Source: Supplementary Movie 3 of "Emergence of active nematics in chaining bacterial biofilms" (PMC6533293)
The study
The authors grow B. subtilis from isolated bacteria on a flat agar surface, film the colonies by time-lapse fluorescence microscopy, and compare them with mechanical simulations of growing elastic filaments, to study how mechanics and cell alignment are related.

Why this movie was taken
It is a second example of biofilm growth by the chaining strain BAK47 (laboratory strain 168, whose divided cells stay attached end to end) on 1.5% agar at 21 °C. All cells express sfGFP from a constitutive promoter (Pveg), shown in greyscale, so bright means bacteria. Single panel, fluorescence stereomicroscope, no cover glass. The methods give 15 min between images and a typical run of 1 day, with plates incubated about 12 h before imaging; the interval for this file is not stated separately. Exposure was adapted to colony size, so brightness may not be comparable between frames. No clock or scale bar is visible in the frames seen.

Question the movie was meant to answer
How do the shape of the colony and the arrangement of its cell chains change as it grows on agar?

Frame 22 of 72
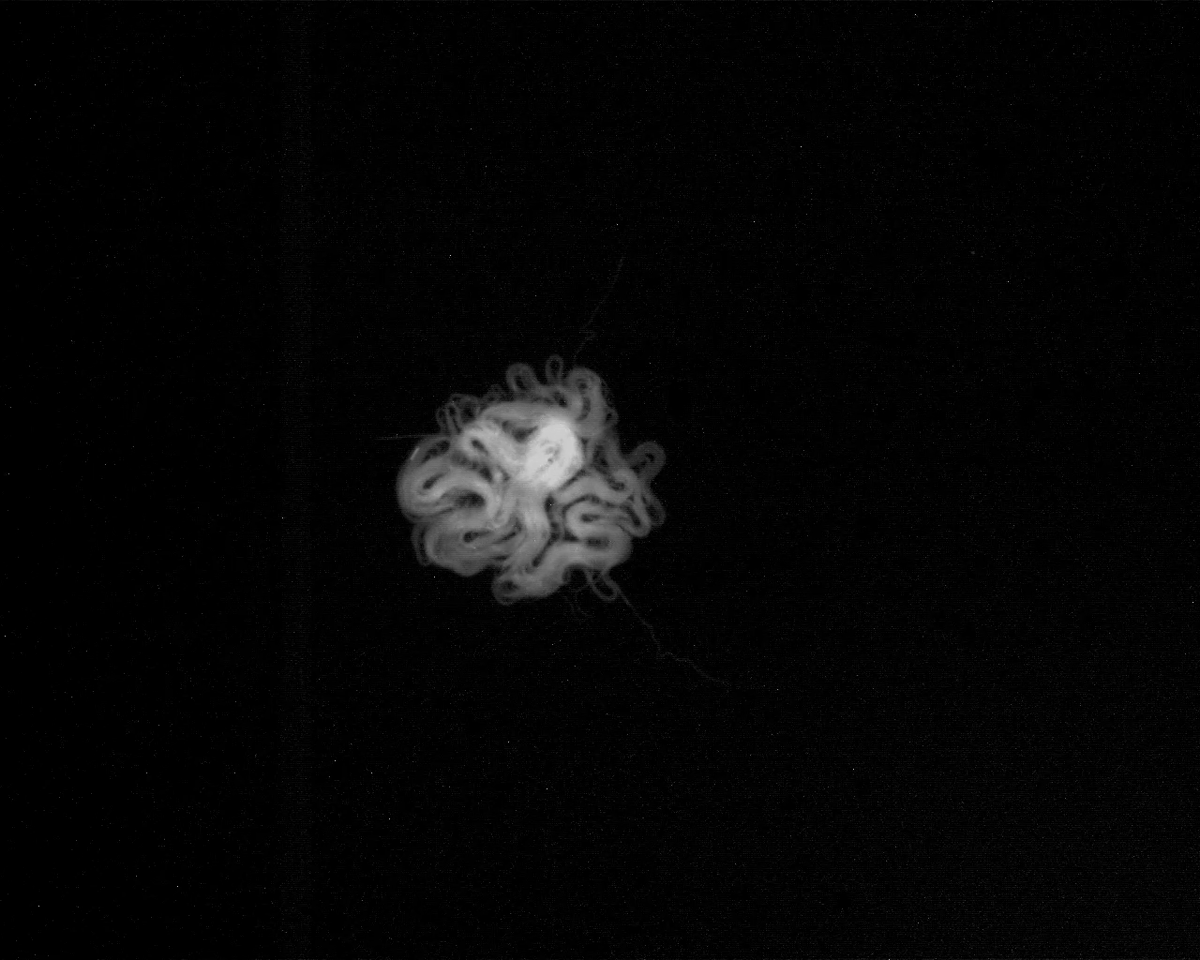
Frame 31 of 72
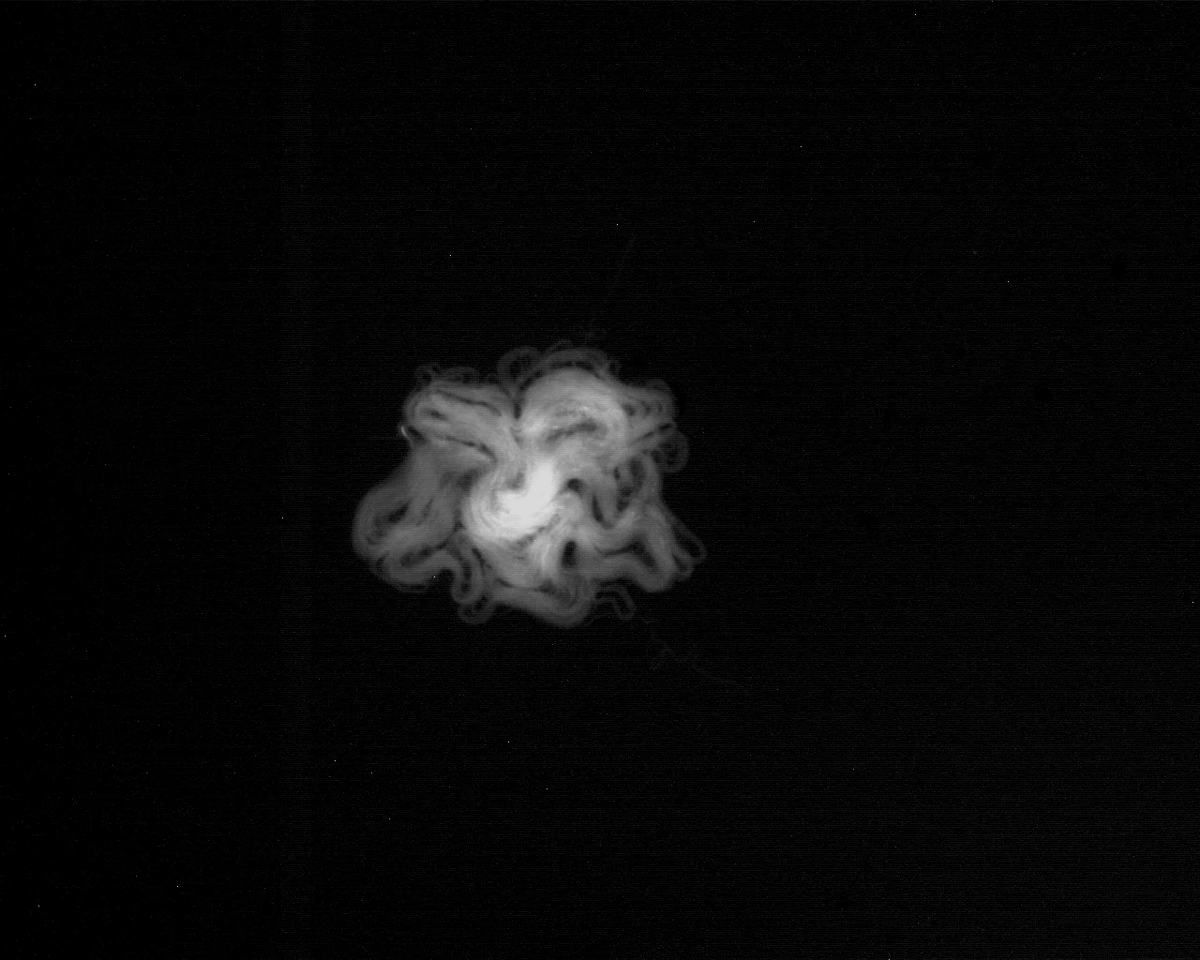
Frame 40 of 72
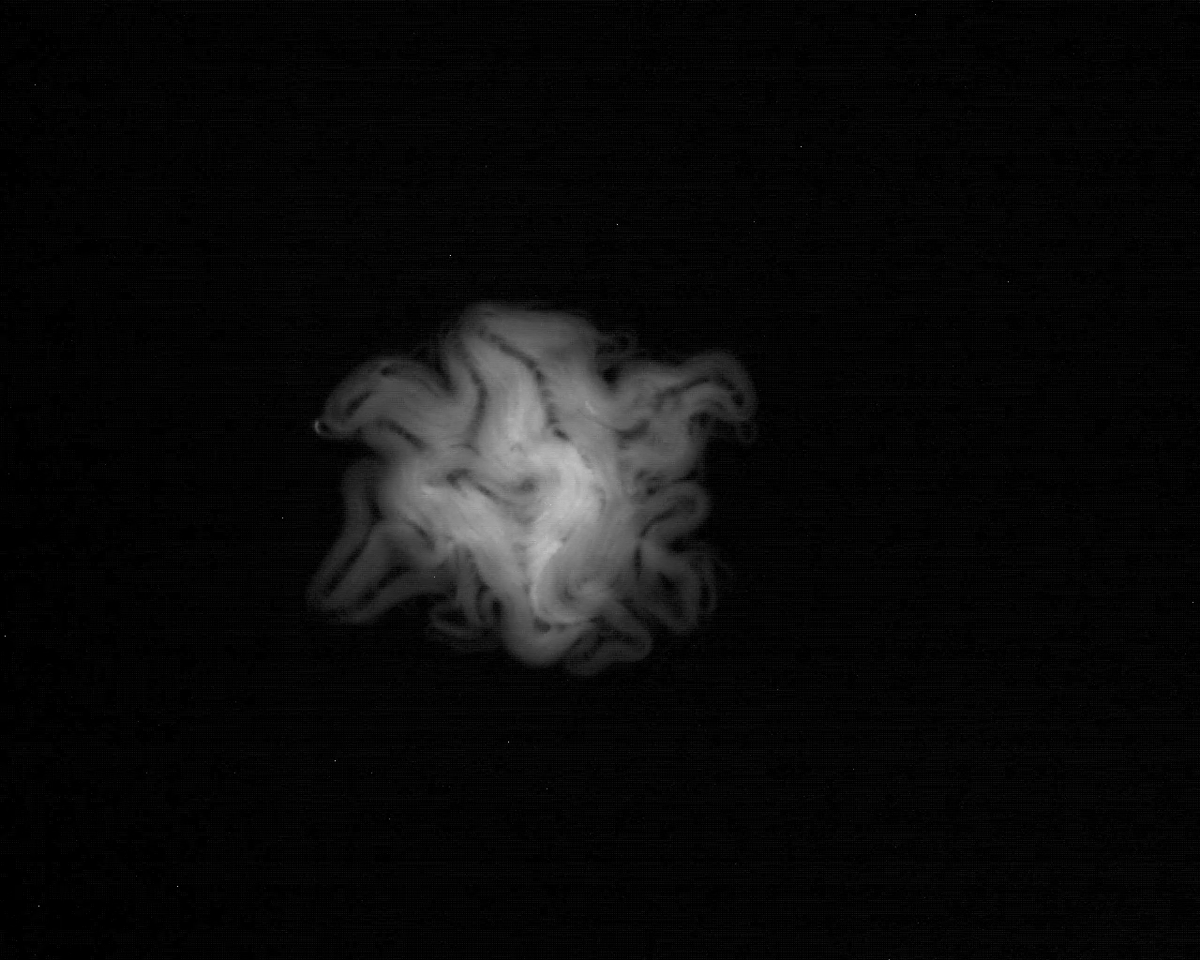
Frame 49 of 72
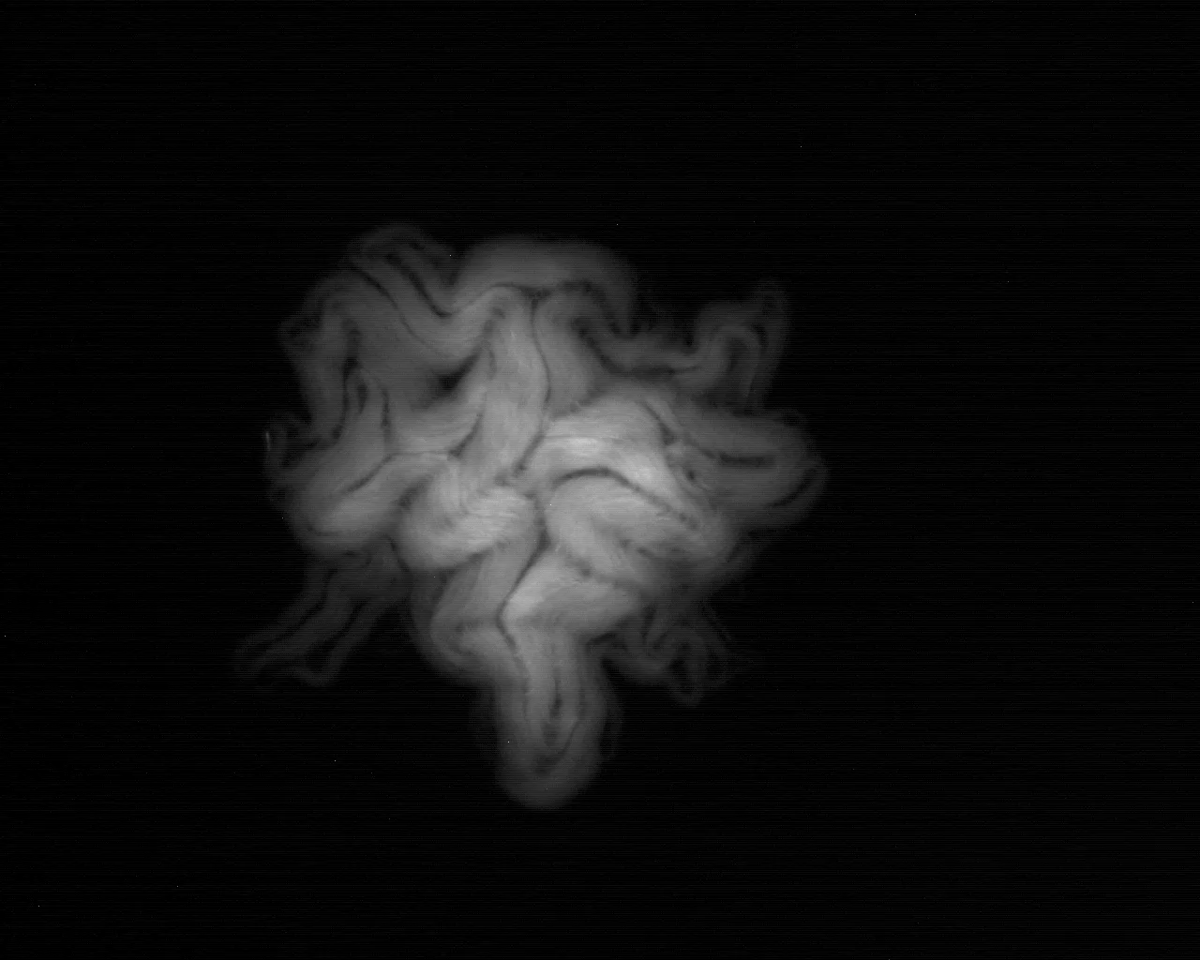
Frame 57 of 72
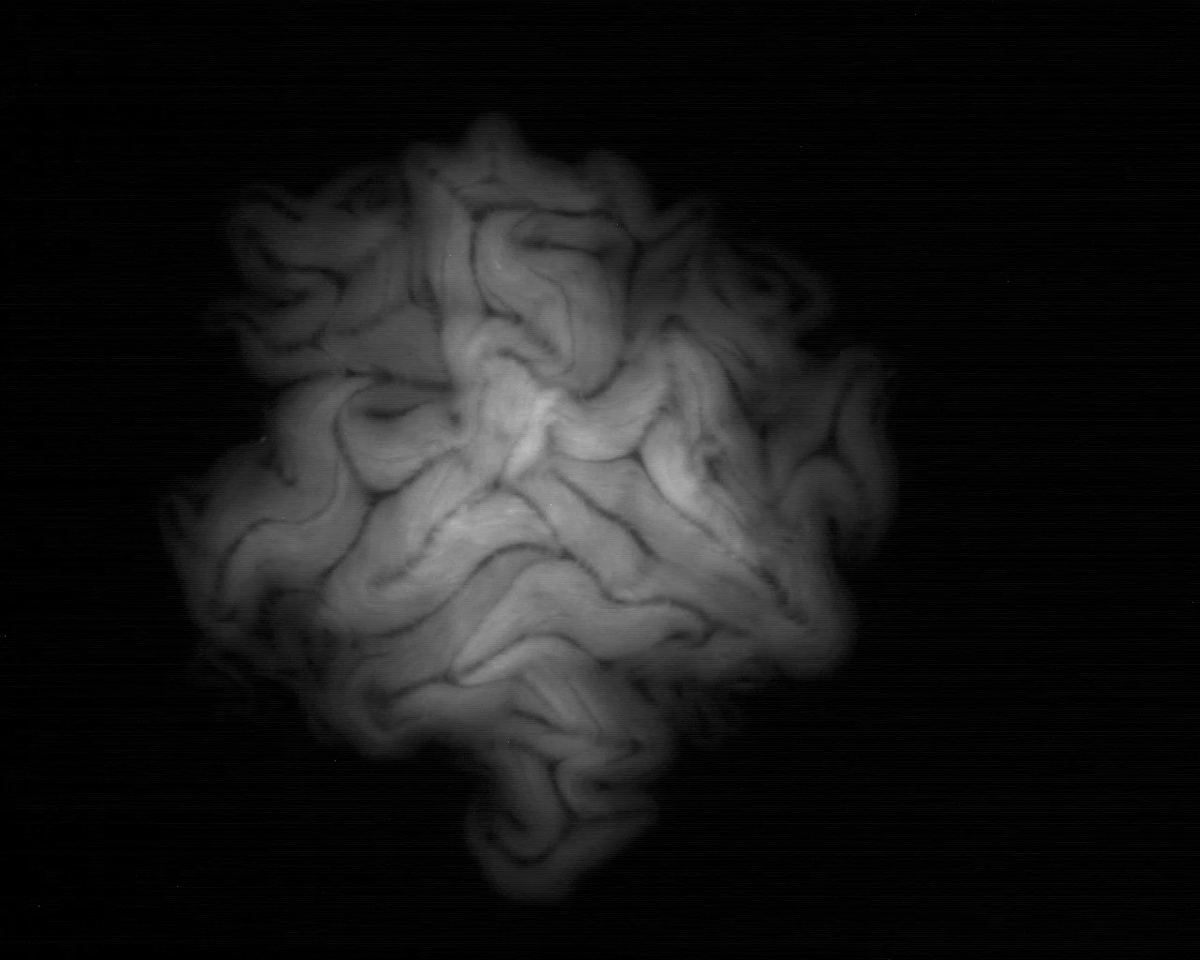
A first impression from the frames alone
Stacked core material seems to discharge into one thick outgrowth. In the frames, the bright swirl opens around frames 35-39. Its brightest limb turns toward one flank as a smooth, sharp-edged hairpin (39-41). By frames 43-45 that hairpin lies at the margin behind the rim and becomes the tongue, while neighbouring flanks still carry thin loops. The sharp rounded front crossing dimmer loops looks like an upper-layer bundle overriding a lower one, though height is not measured. If so, piling up followed by directional release would store chain length early and spend it on spreading later. That could explain part of the faster area gain after frame 31 without any faster cell growth.

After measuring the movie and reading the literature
Colony tongue is a fold, not core discharge
The thick tongue that grows out of this one bacterial colony traces back to chains already lying at or just behind its edge, while the bright material piled in the centre mostly goes elsewhere; whether any layer slid over another was not measured.

A colony of chained B. subtilis grows a thick tongue between frames 37 and 49. The first reader saw a central swirl open, one limb turn into a sharp hairpin and the hairpin become the tongue, and proposed that stacked core chains discharge over the margin. The tests this needs, height maps and sparse labels, cannot be run on this movie. What can be tested is where the tongue's material came from.

The sequence of shapes is real. The link from swirl to tongue is not. Followed backwards, the tongue of frame 47 lies on the southern flank at frame 33, typically 20 pixels from the rim. About 0.1% came from the brightest tenth of frame 34 and 12% from the brightest quarter. A looser cut that includes the base holds 4-10% from the brightest tenth: core arms reach the base and stop. Template matching agrees within 5 pixels at three of eight landmarks and within 19 at the rest. Two tongues in Movie 2 also trace to the flank, making 3 of 3 tongues in two colonies.

Does the hairpin ride over the rim? On the tongue's axis the dark gap ahead of it stays 40-45 pixels behind the rim while the rim advances 153 pixels. A synthetic opaque sheet would have narrowed that band; a half-transparent one would not. Results off the axis are mixed: the band widens at one column, narrows at another and is unclear at two. The two lobes to the south-east lose no visible area against the colony, but small south-west loops grow less, as does a lobe far from the tongue. Optical flow cannot settle it, since it missed much of a synthetic sheet's motion. Local overlap therefore stays possible; a core layer forming the tongue is unlikely. I favour a nested fold moving outward, at about 0.75. A push from the core behind it is untested.

Area growth does speed up near frame 32-33, from about 0.043 to 0.062 per frame. The core spreads more than the rest, but leaving it out lowers the rate by only 0.002-0.005 per frame, a minor part at most.

The source paper already covers the event: it describes folds forming comet-like defects that move outward, cites this movie, and Fig. 4h draws a defect track along this tongue. Earlier work showed bundled chains forming loops that push away from the colony. What remains is the traced origin, a detail.

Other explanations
1. Core layer overrides the margin and forms the tongue (first reader): 0.05; some local overlap by the flank bundle itself: 0.2. For: sharp step, hairpin brighter than the outer arc, x=530 narrowing and slower SW loops, translucent sheet not excluded. Against: flank origin, core ends at the base, moving rim, SE lobes keep area.
2. Core pushes the flank bundle from behind without entering it: about 0.35, compatible with the main explanation and untested. For: a core arm ends at the tongue base and the rim speeds up after frame 35. Against: timing does not show force; growth of the bundle would do the same.
3. Unloading of a stacked core is the main cause of faster area gain: 0.1. For: the brightest tenth spread 2.6-2.9x against 2.0-2.3x for the rest (frames 33 or 35 to 47). Against: leaving it out lowers the rate only from 0.061-0.062 to 0.059-0.060 per frame, or to 0.0575 for the brightest quarter, against a rise of about 0.02; core brightness share falls about as elsewhere (ln -0.91 against -0.83 to -0.92). Only 13% of the area gain lies in the tongue box.
4. Drift or exposure artefact: below 0.03.

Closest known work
PMC6533293 (opened, source): same colony and same tongue, its defect track plotted, folding mechanism stated. Left as new: only the traced flank origin, a detail.
PMC4403855 (passages opened): B. subtilis bundles of aligned chains fold into loops that push themselves away from the colony; bundles a single cell layer thick. Different medium and strain; no core-to-loop tracing.
PMC13506060 (passages opened): chains buckle locally in a liquid crystal; different setting.
PMC6411370, PMC12106844 (abstracts only): mechanical limits and verticalization in E. coli colonies; no release into a tongue.

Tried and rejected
Local expansion map: too noisy to infer layers (expansion against brightness change, correlation -0.14 to -0.17). Optical flow as a test for overriding: its synthetic control under-reported overlaid motion. Gap width as a general test for overriding: works for an opaque sheet, fails for a half-transparent one. Total brightness as biomass: exposure is adaptive and frames 1-15 look clipped. First flow run too slow, discarded.

